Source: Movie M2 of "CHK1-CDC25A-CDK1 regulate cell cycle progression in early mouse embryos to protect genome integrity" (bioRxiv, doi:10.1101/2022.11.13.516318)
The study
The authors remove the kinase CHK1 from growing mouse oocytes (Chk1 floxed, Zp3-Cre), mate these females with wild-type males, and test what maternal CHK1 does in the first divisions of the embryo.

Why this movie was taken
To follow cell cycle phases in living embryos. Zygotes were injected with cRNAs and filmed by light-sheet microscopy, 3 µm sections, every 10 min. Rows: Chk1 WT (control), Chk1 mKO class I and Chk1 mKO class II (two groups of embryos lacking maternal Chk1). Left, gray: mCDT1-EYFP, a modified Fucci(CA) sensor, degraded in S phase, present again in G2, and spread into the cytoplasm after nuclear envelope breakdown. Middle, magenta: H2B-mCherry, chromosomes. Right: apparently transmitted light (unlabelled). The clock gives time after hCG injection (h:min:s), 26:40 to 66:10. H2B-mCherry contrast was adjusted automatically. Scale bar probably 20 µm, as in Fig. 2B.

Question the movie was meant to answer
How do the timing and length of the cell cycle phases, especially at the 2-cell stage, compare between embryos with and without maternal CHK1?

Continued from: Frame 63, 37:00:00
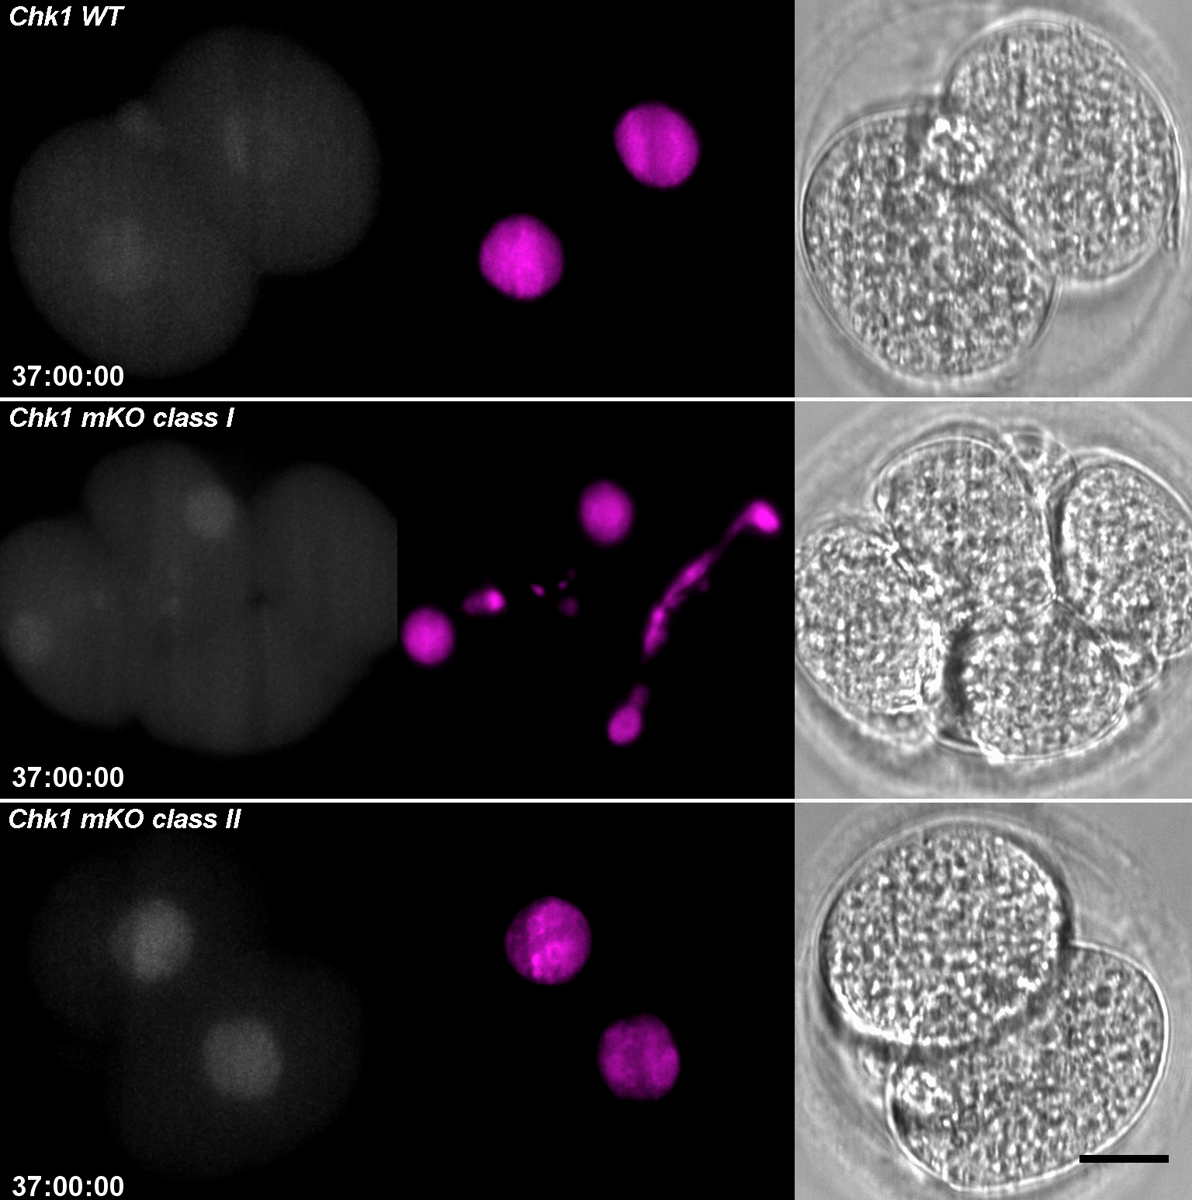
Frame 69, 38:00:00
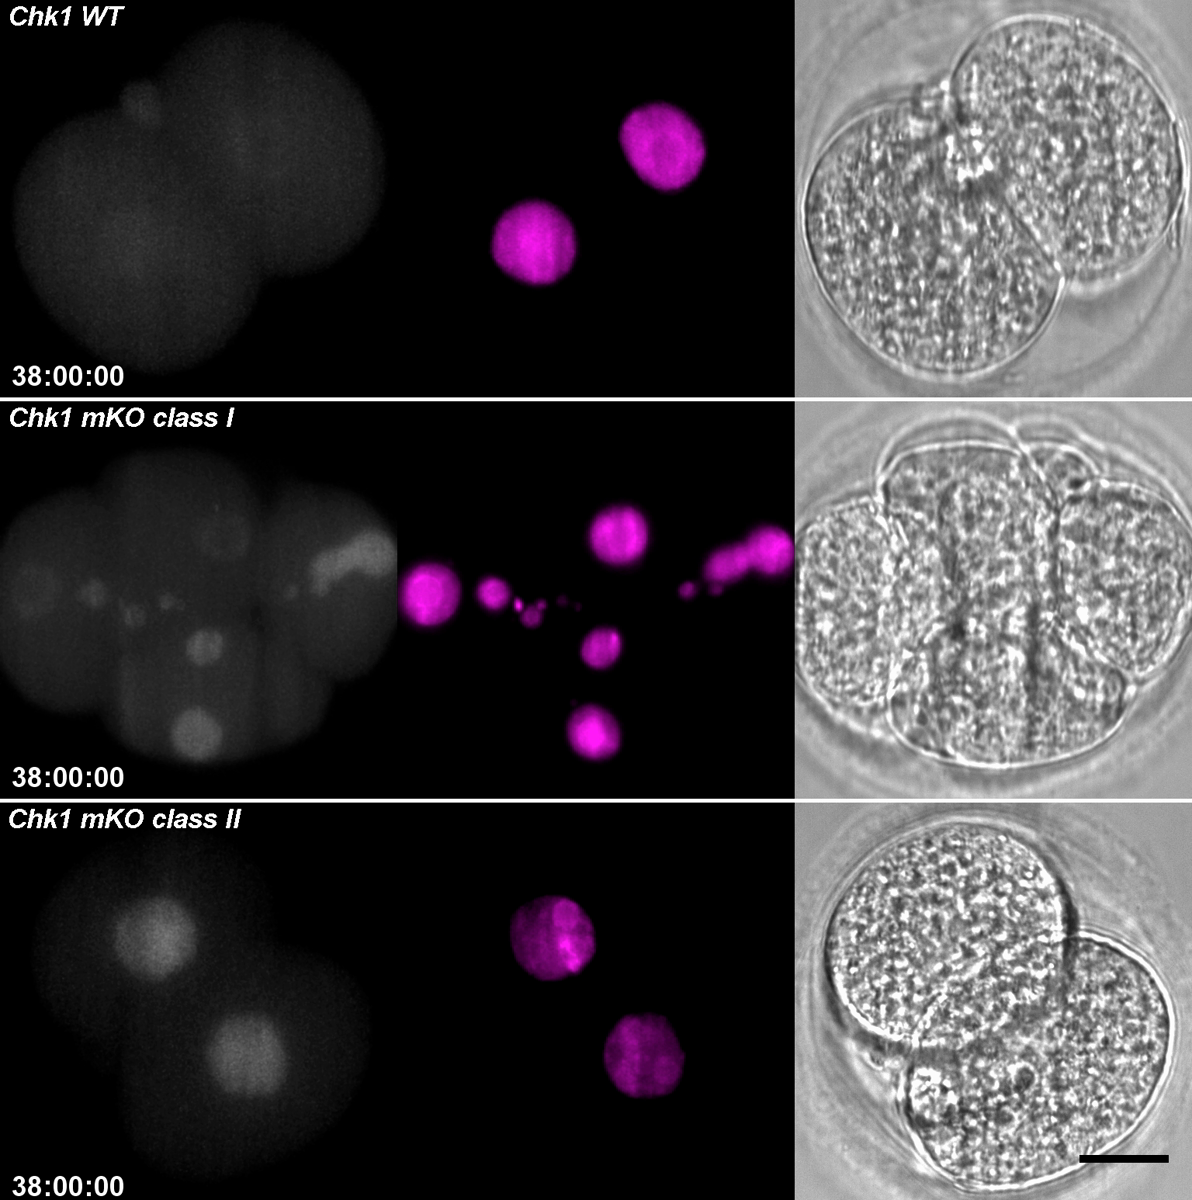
Class I's second chromatin bridge has broken, and its missegregated DNA is being packaged outside the main nuclei. The stretched bridge parts by about 37:20. One daughter keeps a large separate body beside its nucleus, while the other has a lobed chromatin mass with small fragments nearby. These daughters load mCDT1-EYFP from about 37:30, into the lobed mass and the large separate body as well, so rebuilt envelopes are importing and G1 has begun.

The earlier-dividing daughters lose nuclear sensor between about 37:30 and 38:00, entering their third S phase after roughly 1.5 hours of G1. Neither pair shows a visible G1 arrest despite the damage. Several small bodies beside them keep sensor after the main nuclei dim. This confirms functional micronuclei envelopes at least in part; in other cells micronuclei often replicate late or poorly, so their replication is probably delayed.

Class II stays in G2, sensor-rich with intact nuclei, about three hours after its clear sensor return. The control remains sensor-poor in S phase.

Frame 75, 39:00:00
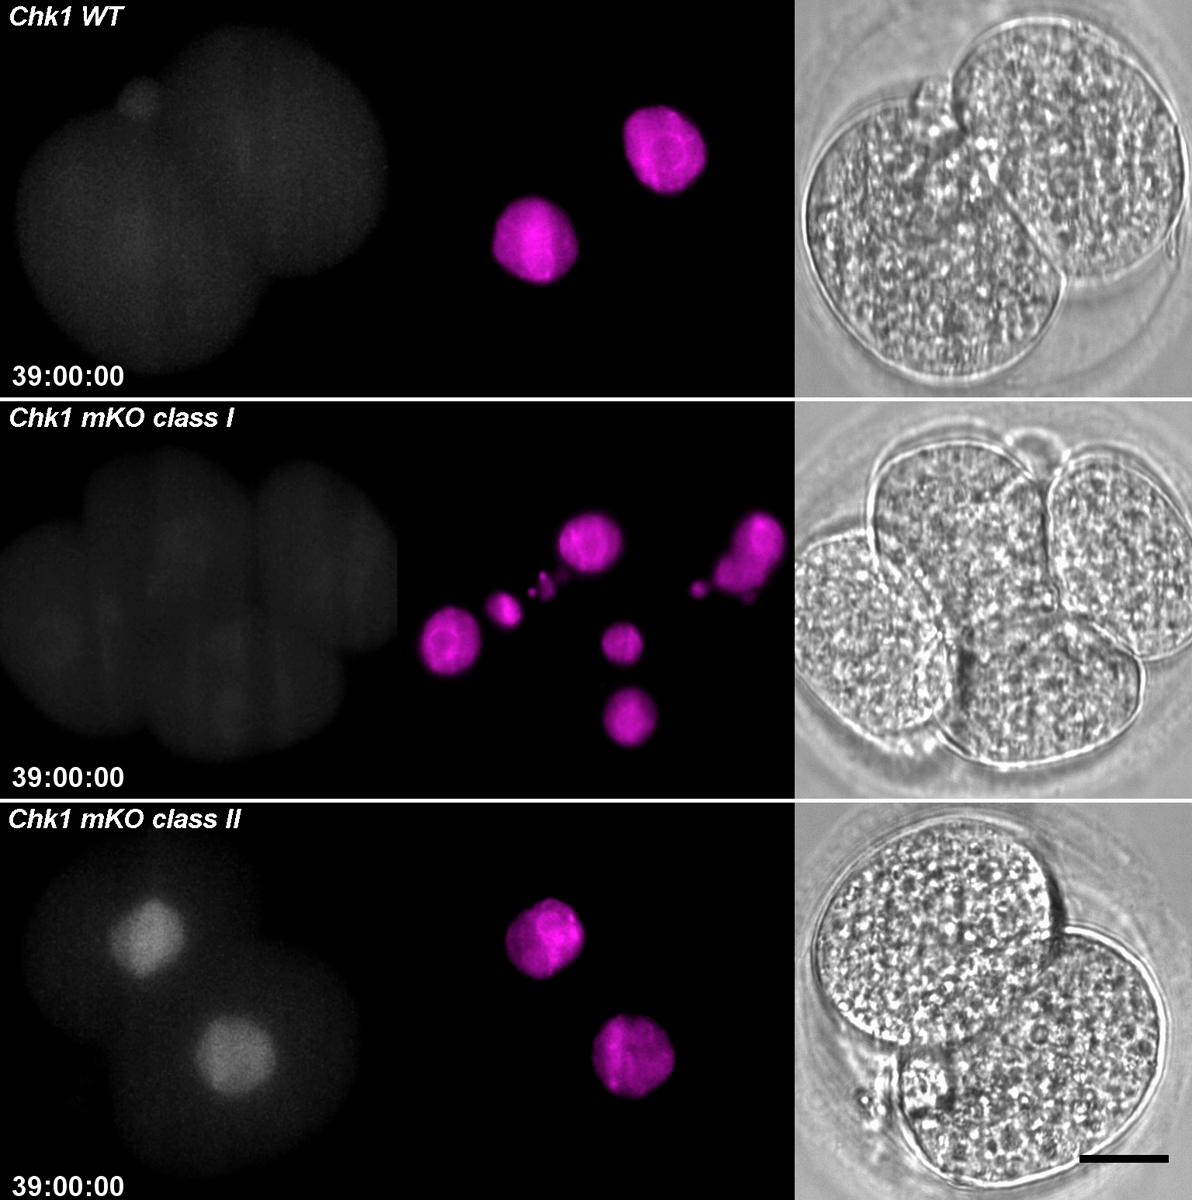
The second pair of class I daughters now enters its third S phase, so all four blastomeres are replicating despite having divided with bridged chromatin. The lobed nucleus, its sister and the large separate body lose mCDT1-EYFP from about 38:10 and match the cytoplasm by 38:40, after roughly 1.5 hours of G1, much like the earlier pair. The damage has not visibly delayed the G1/S transition.

The separate body dims slightly after its main nucleus, and the micronuclei beside the earlier pair also go dark by about 38:30. Their lag is therefore only tens of minutes, which fits slightly delayed replication, although leaky micronuclear envelopes could also empty them. H2B-mCherry persists in these bodies, so their chromatin remains separate from the main nuclei.

Class II stays in G2, about four hours after its clear sensor return: its nuclei keep the sensor, and the mottled chromatin shows no convincing condensation into chromosomes. The control remains sensor-poor, more than three hours into S phase.

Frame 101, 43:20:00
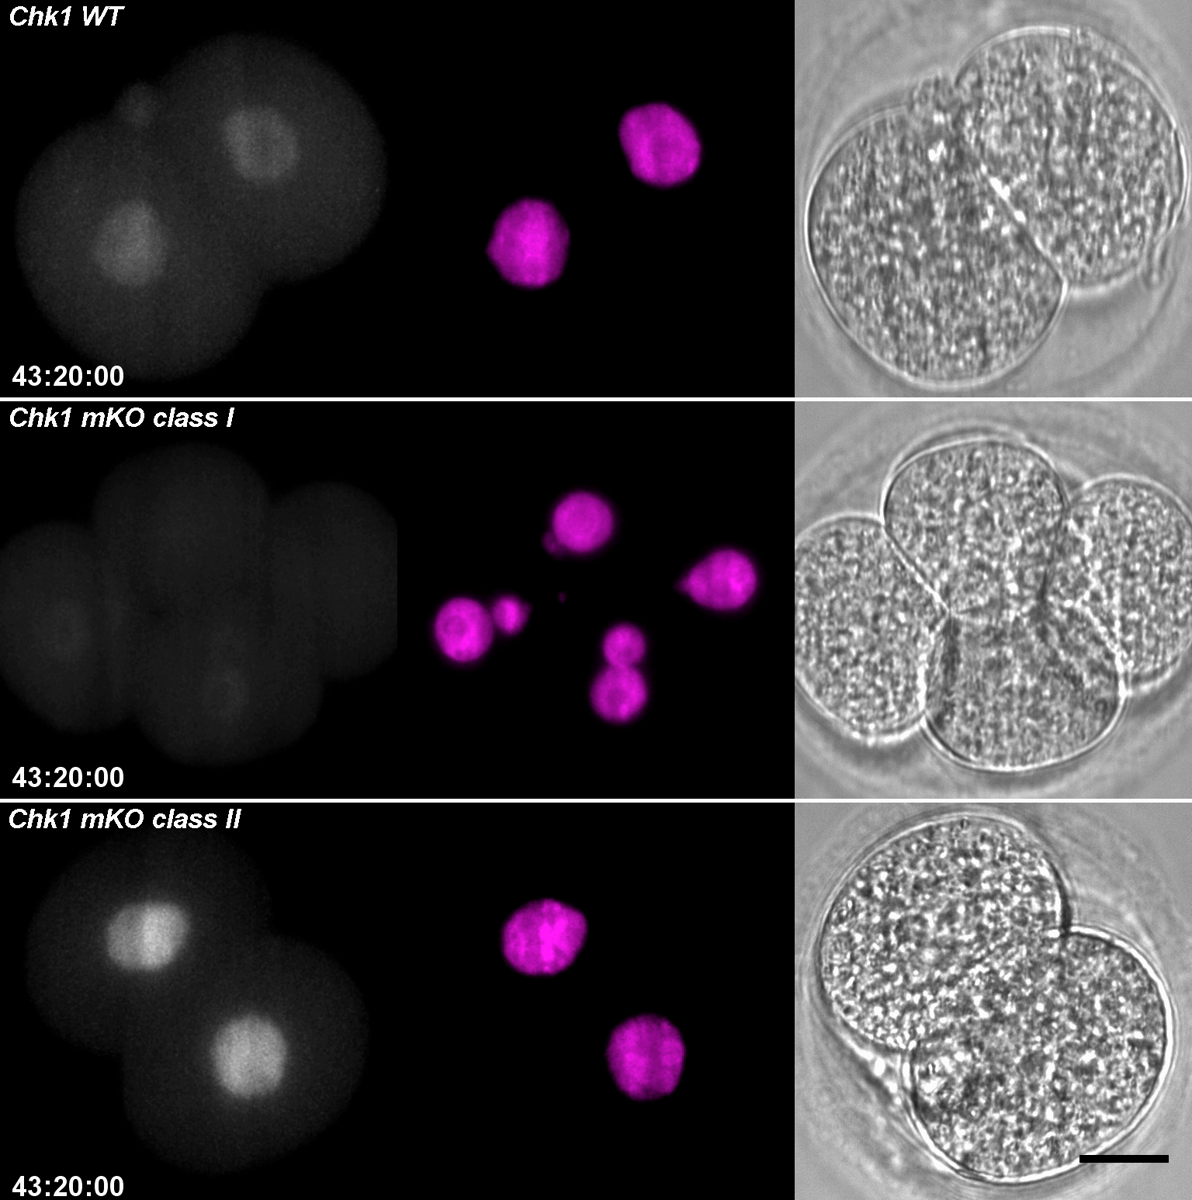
The control embryo finishes its second S phase and enters G2 of the 2-cell stage. mCDT1-EYFP begins to rise again in both nuclei from about 40:30, is visible by 41:10-41:50, and keeps rising over smooth chromatin. Its S phase therefore lasted about 5-6 hours, longer than class II's 3.5-4 and about twice class I's 2.5-3, so both embryos lacking maternal CHK1 replicated for less time by this sensor, class I most strikingly. Class II remains in G2 more than eight hours after clear sensor return, with rising sensor and intact, mottled nuclei. Its mitotic brake still holds, so some CHK1-independent restraint or newly made CHK1 probably contributes.

Class I has lost its earlier pace: none of its four blastomeres enters mitosis more than 4.5 hours after starting S phase. Faint nuclear sensor in two of them from about 41:50 may signal G2, but their sensor supply is low. The lobed nucleus rounds into a teardrop, and a large separate body moves against its main nucleus. Damage may be slowing replication or mitotic entry.

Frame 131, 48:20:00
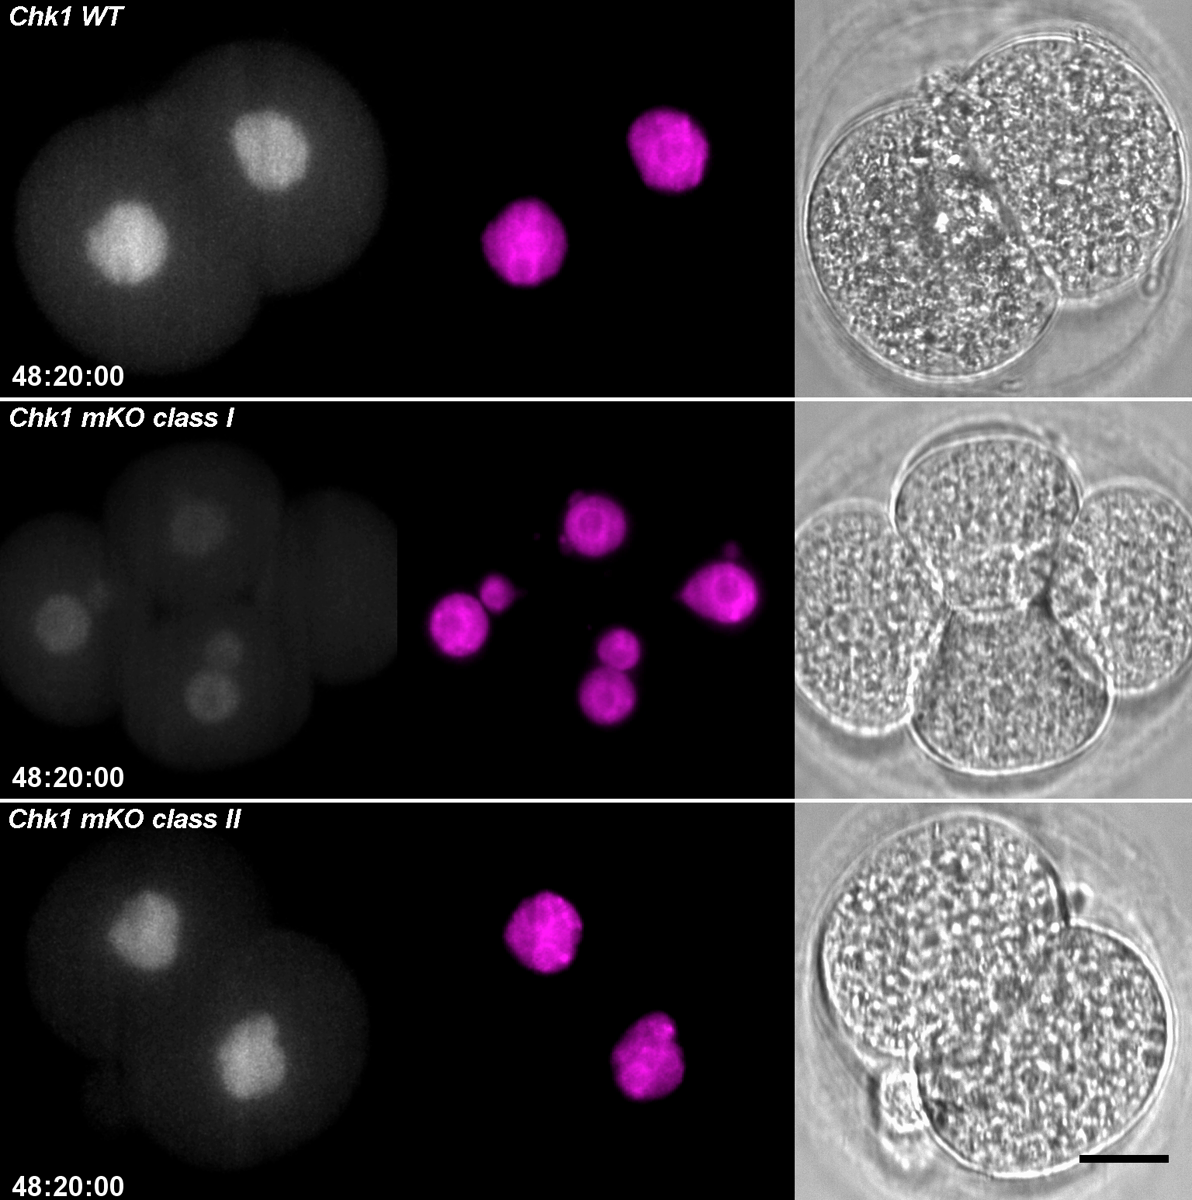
No blastomere divides in these five hours; all three embryos hold back mitosis. The control's mCDT1-EYFP keeps climbing in rounded, uncondensed nuclei, so its G2 now exceeds seven hours, as expected for normal 2-cell embryos.

Class I's damaged blastomeres finish replication unevenly. Sensor strengthens in the two nuclei that showed it first, appears in a third by about 45:20, and stays undetectable in the teardrop nucleus, about ten hours after S-phase entry. The large separate body beside one nucleus regains sensor some three hours after that nucleus, and the body in another blastomere later still, fitting slow replication or weak import in micronuclei. The earliest nuclei have spent over six hours in apparent G2, against 1.5 hours last cycle, so a brake now works. CHK1 made from the paternal wild-type allele may supply it, or other damage signalling.

Class II's sensor peaks at about 44:00 in one nucleus and 45:40 in the other, then begins to fall, though it stays nuclear about 13 hours after its clear return. Its nuclei become more irregular, with small bright H2B spots and one bulging lobe. This may be early condensation or abnormal nuclear structure, but retained sensor argues against envelope breakdown.

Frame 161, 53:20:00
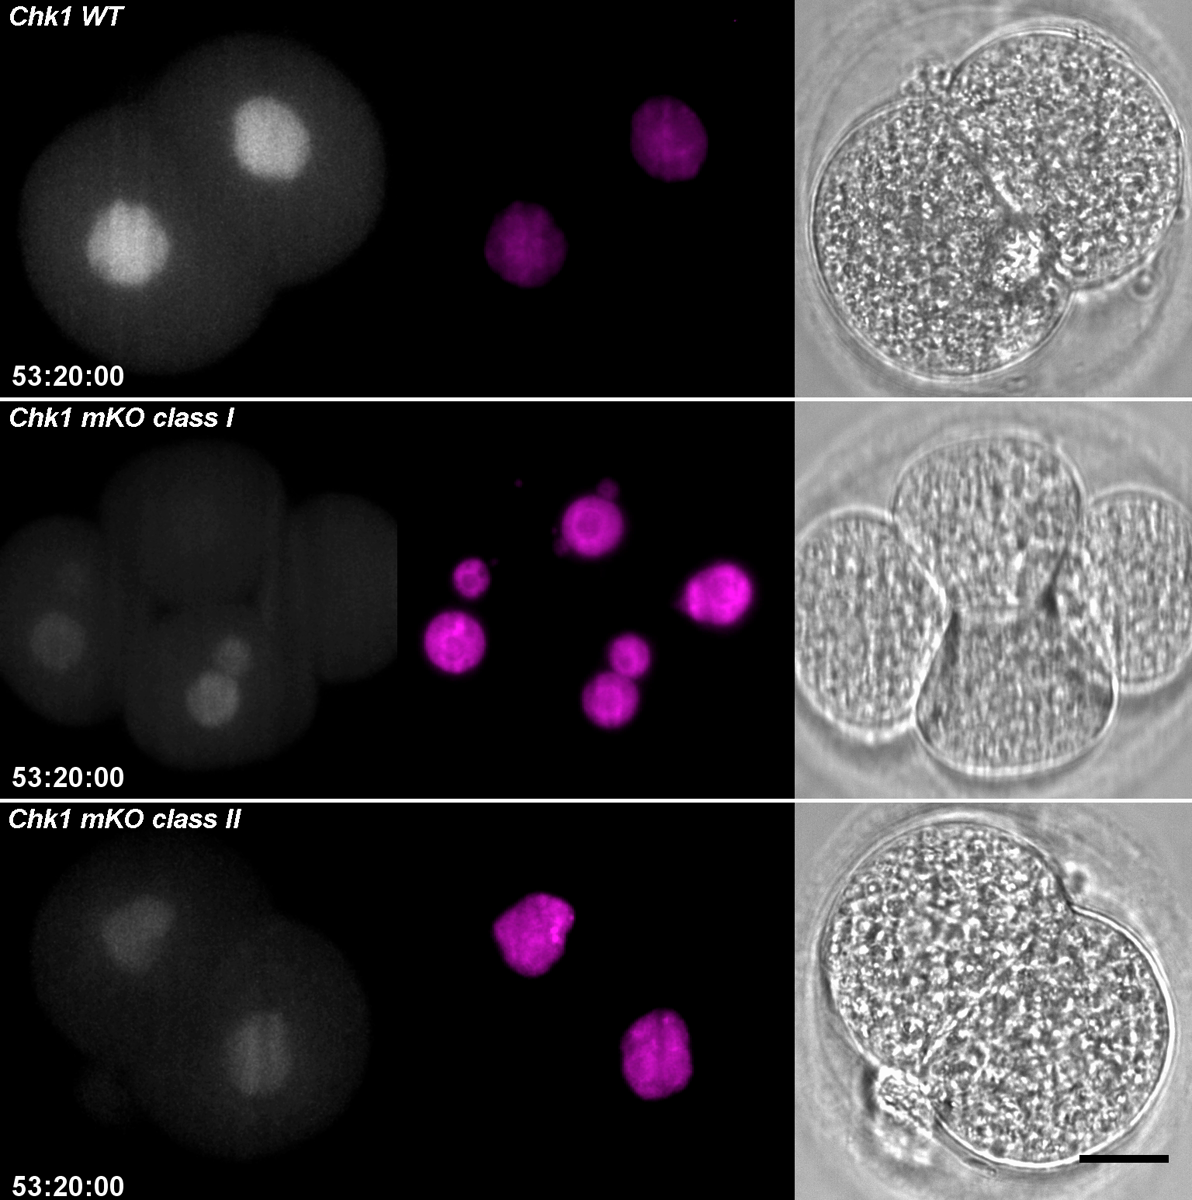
No blastomere enters mitosis, and the two mutant embryos increasingly look arrested rather than slow. The control keeps mCDT1-EYFP high in rounded, uncondensed nuclei about 12 hours after it first returned, fitting the long normal 2-cell G2; its sensor peaks near 50:00 and then eases by about a tenth. Its sudden H2B-mCherry dimming at 53:20 probably reflects automatic contrast.

Class II still has two intact, uncondensed nuclei about 18 hours after clear sensor return, which makes the early condensation suggested at 48:20 unlikely. Their sensor keeps fading gradually in both sisters, yet stays nuclear. That differs from the abrupt clearance at earlier S-phase entries and from envelope breakdown; failing synthesis as injected cRNA decays, or protein turnover in an ailing embryo, is more likely, although slow DNA synthesis could contribute.

In class I, sensor fades over about four hours in one nucleus until it is barely above the cytoplasm at 53:20, and weakens by about a third in another, but still rises slightly in a third and its attached body. Such asynchrony fits unequal damage. The fading is far slower than the half-hour loss at S-phase entry, so sensor turnover is likelier than renewed replication. The teardrop nucleus rounds up without visible sensor.

